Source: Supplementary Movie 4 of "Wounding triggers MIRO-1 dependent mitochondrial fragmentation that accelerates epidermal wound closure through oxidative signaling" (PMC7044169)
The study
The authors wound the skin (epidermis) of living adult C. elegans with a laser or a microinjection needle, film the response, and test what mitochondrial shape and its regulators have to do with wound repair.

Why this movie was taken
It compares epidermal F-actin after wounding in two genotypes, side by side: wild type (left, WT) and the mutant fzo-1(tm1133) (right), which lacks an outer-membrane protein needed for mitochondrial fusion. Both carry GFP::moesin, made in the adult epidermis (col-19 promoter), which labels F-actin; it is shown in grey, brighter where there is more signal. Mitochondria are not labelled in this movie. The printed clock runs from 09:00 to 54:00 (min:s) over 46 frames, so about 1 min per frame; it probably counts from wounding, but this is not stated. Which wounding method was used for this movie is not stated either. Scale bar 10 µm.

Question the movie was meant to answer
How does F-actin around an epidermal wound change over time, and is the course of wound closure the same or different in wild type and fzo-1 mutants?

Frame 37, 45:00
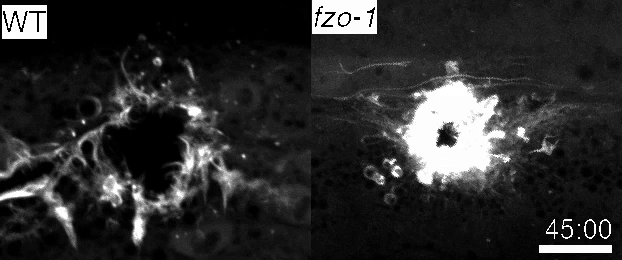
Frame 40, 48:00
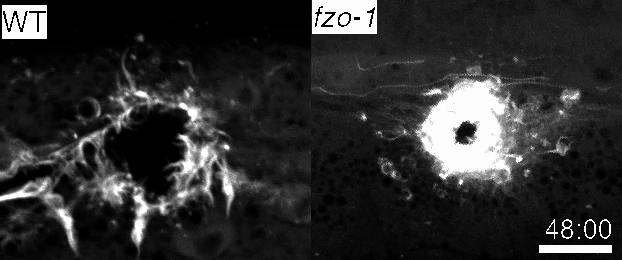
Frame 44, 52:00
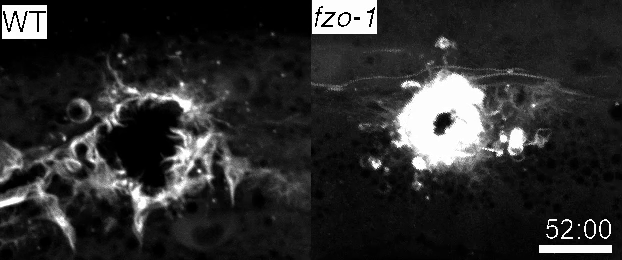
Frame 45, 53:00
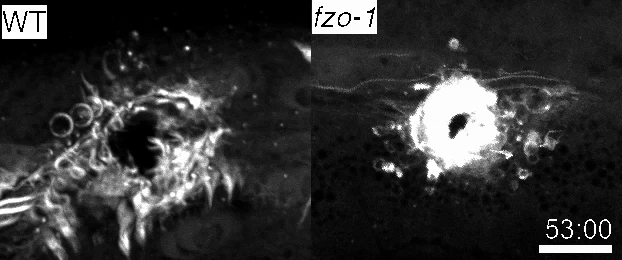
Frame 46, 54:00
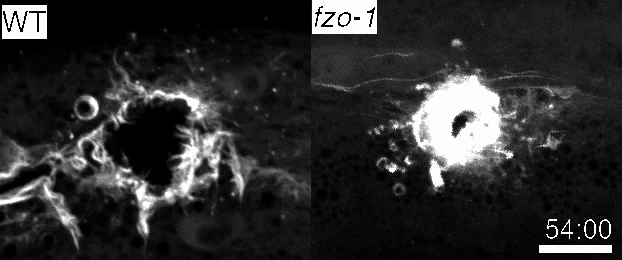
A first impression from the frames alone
Actin coats flash on 1-2 µm round bodies in a cytoplasm full of similar-sized dark voids; they might be damaged, fragmented mitochondria. Seen: the mutant cytoplasm holds many small round voids that exclude the probe, and from about 36 min a few rings of similar size gain bright coats that dim or change within minutes while most voids stay bare. The notes favour membrane trafficking. Established: in cultured mammalian cells, transient F-actin clouds can assemble around depolarized or dividing mitochondria, and losing outer-membrane fusion fragments mitochondria into small round bodies. Inference: some coats could be Arp2/3-driven actin on individual damaged mitochondria, linking the genotype directly to the actin phenotype. Voids also occur in wild type, so lipid droplets, lysosomes and endosomes are real alternatives, and a labelled wild-type ring in this study reportedly lacked a mitochondrial marker.

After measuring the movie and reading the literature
Actin shells come and go near skin wounds
Near a wound in worm skin, a few small round bodies gain, lose and sometimes regain a shell of actin over minutes; this happens in normal worms too, where the two sites that could be checked for mitochondria showed little or no mitochondrial signal inside.

What is inside the coated bodies of the fzo-1 mutant cannot be tested here: no organelle label was filmed with actin in it. What can be checked is whether the coats are real and whether they need the mutation.

They are real. In the one fzo-1 animal, with frames registered on the dark voids, one body is a dark void from about frame 22. It has a thin coat in frames 24-30, a rim no brighter than a bare neighbour in 32-33, and a strong coat from 35. A second body, tracked less well, is coated in 27-40, nearly bare in 43-45 and coated in 46. A void less than 2 µm away shows no coat of its own, although its rim reading is contaminated by bright neighbours late on. Focus or display changes would affect all alike. Coats start earlier (frames 24-27) and lie closer to the collar (mostly 1-5 µm) than first described.

The behaviour does not need the mutation. In the wild-type half a body nearly 3 µm wide is bright at the start, dims without becoming quite bare, and brightens again at the end. Wild-type Movie 3, one animal, films actin and mitochondria together: rings of 1.1-1.4 µm appear for a few minutes at two sites. At one, no mitochondrial signal lies inside in any of eleven coated frames; mitochondrion-centred positions read about 225, and only 1-2% of random positions are as clear. The other site is weaker, with slight signal in two of four frames. The first site was coated twice, but no void was visible in between and the centres differ slightly, so these may be two bodies.

The best account, about 65%, is actin assembling on vacuoles near the wound, as in the repeated actin flashes known on phagosomes. Which vacuole, and why, is inference. RAB-5 vesicles gather at wounds in this tissue, but no coat was described in the passages I read.

The mitochondrial reading in fzo-1 stays open at about 13-15%: its mitochondria are round and swollen, a ruptured one could lose its matrix label, and actin around damaged mitochondria is well described in cultured cells.

The paper measures wound-ring diameter and, in the passages read, does not mention coated bodies, though one is visible in Supplementary Fig. 2b. Only the setting would be new. Filming actin with mitochondrial, endosomal and lysosomal markers in fzo-1 would settle it.

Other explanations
1. Actin on single damaged or swollen mitochondria in fzo-1 (about 15%). For: fzo-1 mitochondria are round and swollen (Supp. Fig. 3d), about void size; body A looks like neighbouring voids when bare; actin assembly on mitochondria is known in cultured cells; the FCCP panel of Fig. 2f shows extra bright spots, unresolved. Against: 2 of 2 WT sites lack clear matrix signal; coating also occurs without loss of fzo-1.
2. Newly made vesicles arriving coated (about 10%). For: vesicles appear below the membrane after wounding; no prior void was seen at Movie 3 site 1. Against: body A is a dark void before, between and during coats.
3. Lipid droplets or storage granules (about 5%). For: some dark voids in Movie 3 are red-negative (9-22 per frame, inflated by wound-hole and compression pixels); Movie 14 shows very large voids in fzo-1 and drp-1. Against: actin flashes are typical of membrane-bounded compartments (inference).
4. Focus, drift or compression: rejected. Neighbouring voids stay sharp and bare. F45 is a jump frame and is not relied on. The remaining about 5% is unassigned.

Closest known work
Nearest: PMC2920849 (opened in passages): repeated WASP-Arp2/3 actin cycles on macrophage phagosomes; it cites Yam & Theriot 2004 and Liebl & Griffiths 2009. Same: transient, repeated coats on a persisting round compartment. Left as new: only the setting, coated bodies beside a wound in living worm epidermis, in both genotypes.
PMC7043892 (opened in passages): worm epidermal wounds; RAB-5 static donuts of 0.3-0.8 µm, small RAB-5 vesicles gather in 10-15 min. Passages read describe no actin coats; donuts are smaller.
PMC5056443 (opened in passages): actin cycles on and off mitochondrial subpopulations in 14 min in cultured cells.
PMC5932465 (opened in passages): early transient actin on mitochondria, then cages after about 2 h of CCCP, HEK293 cells.
PMC7855202 (review, opened in passages): no actin-coated vesicles in passages read.
Abstract only: PMC12550048, damage-induced actin around mitochondria within 2 min; PMC8654373, F-actin around early endosomes.

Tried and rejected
Asking whether mitochondria appear as dark voids in the green channel of Movie 3: green under red is about 20% lower, but compression leaves a pattern at every mitochondrion, so unusable. Void density (fzo-1 6.5, WT 17 per 100 µm2) against mitochondrial density in Movie 3 (41-48): no match, but void detection is contrast-limited, so neither for nor against. Counts of red-negative voids mix in wound-hole pixels. Genotype comparison of coat frequency: not attempted, different display scaling and one animal each. The first track of the large WT body failed after about f41 and was redone from visual positions.

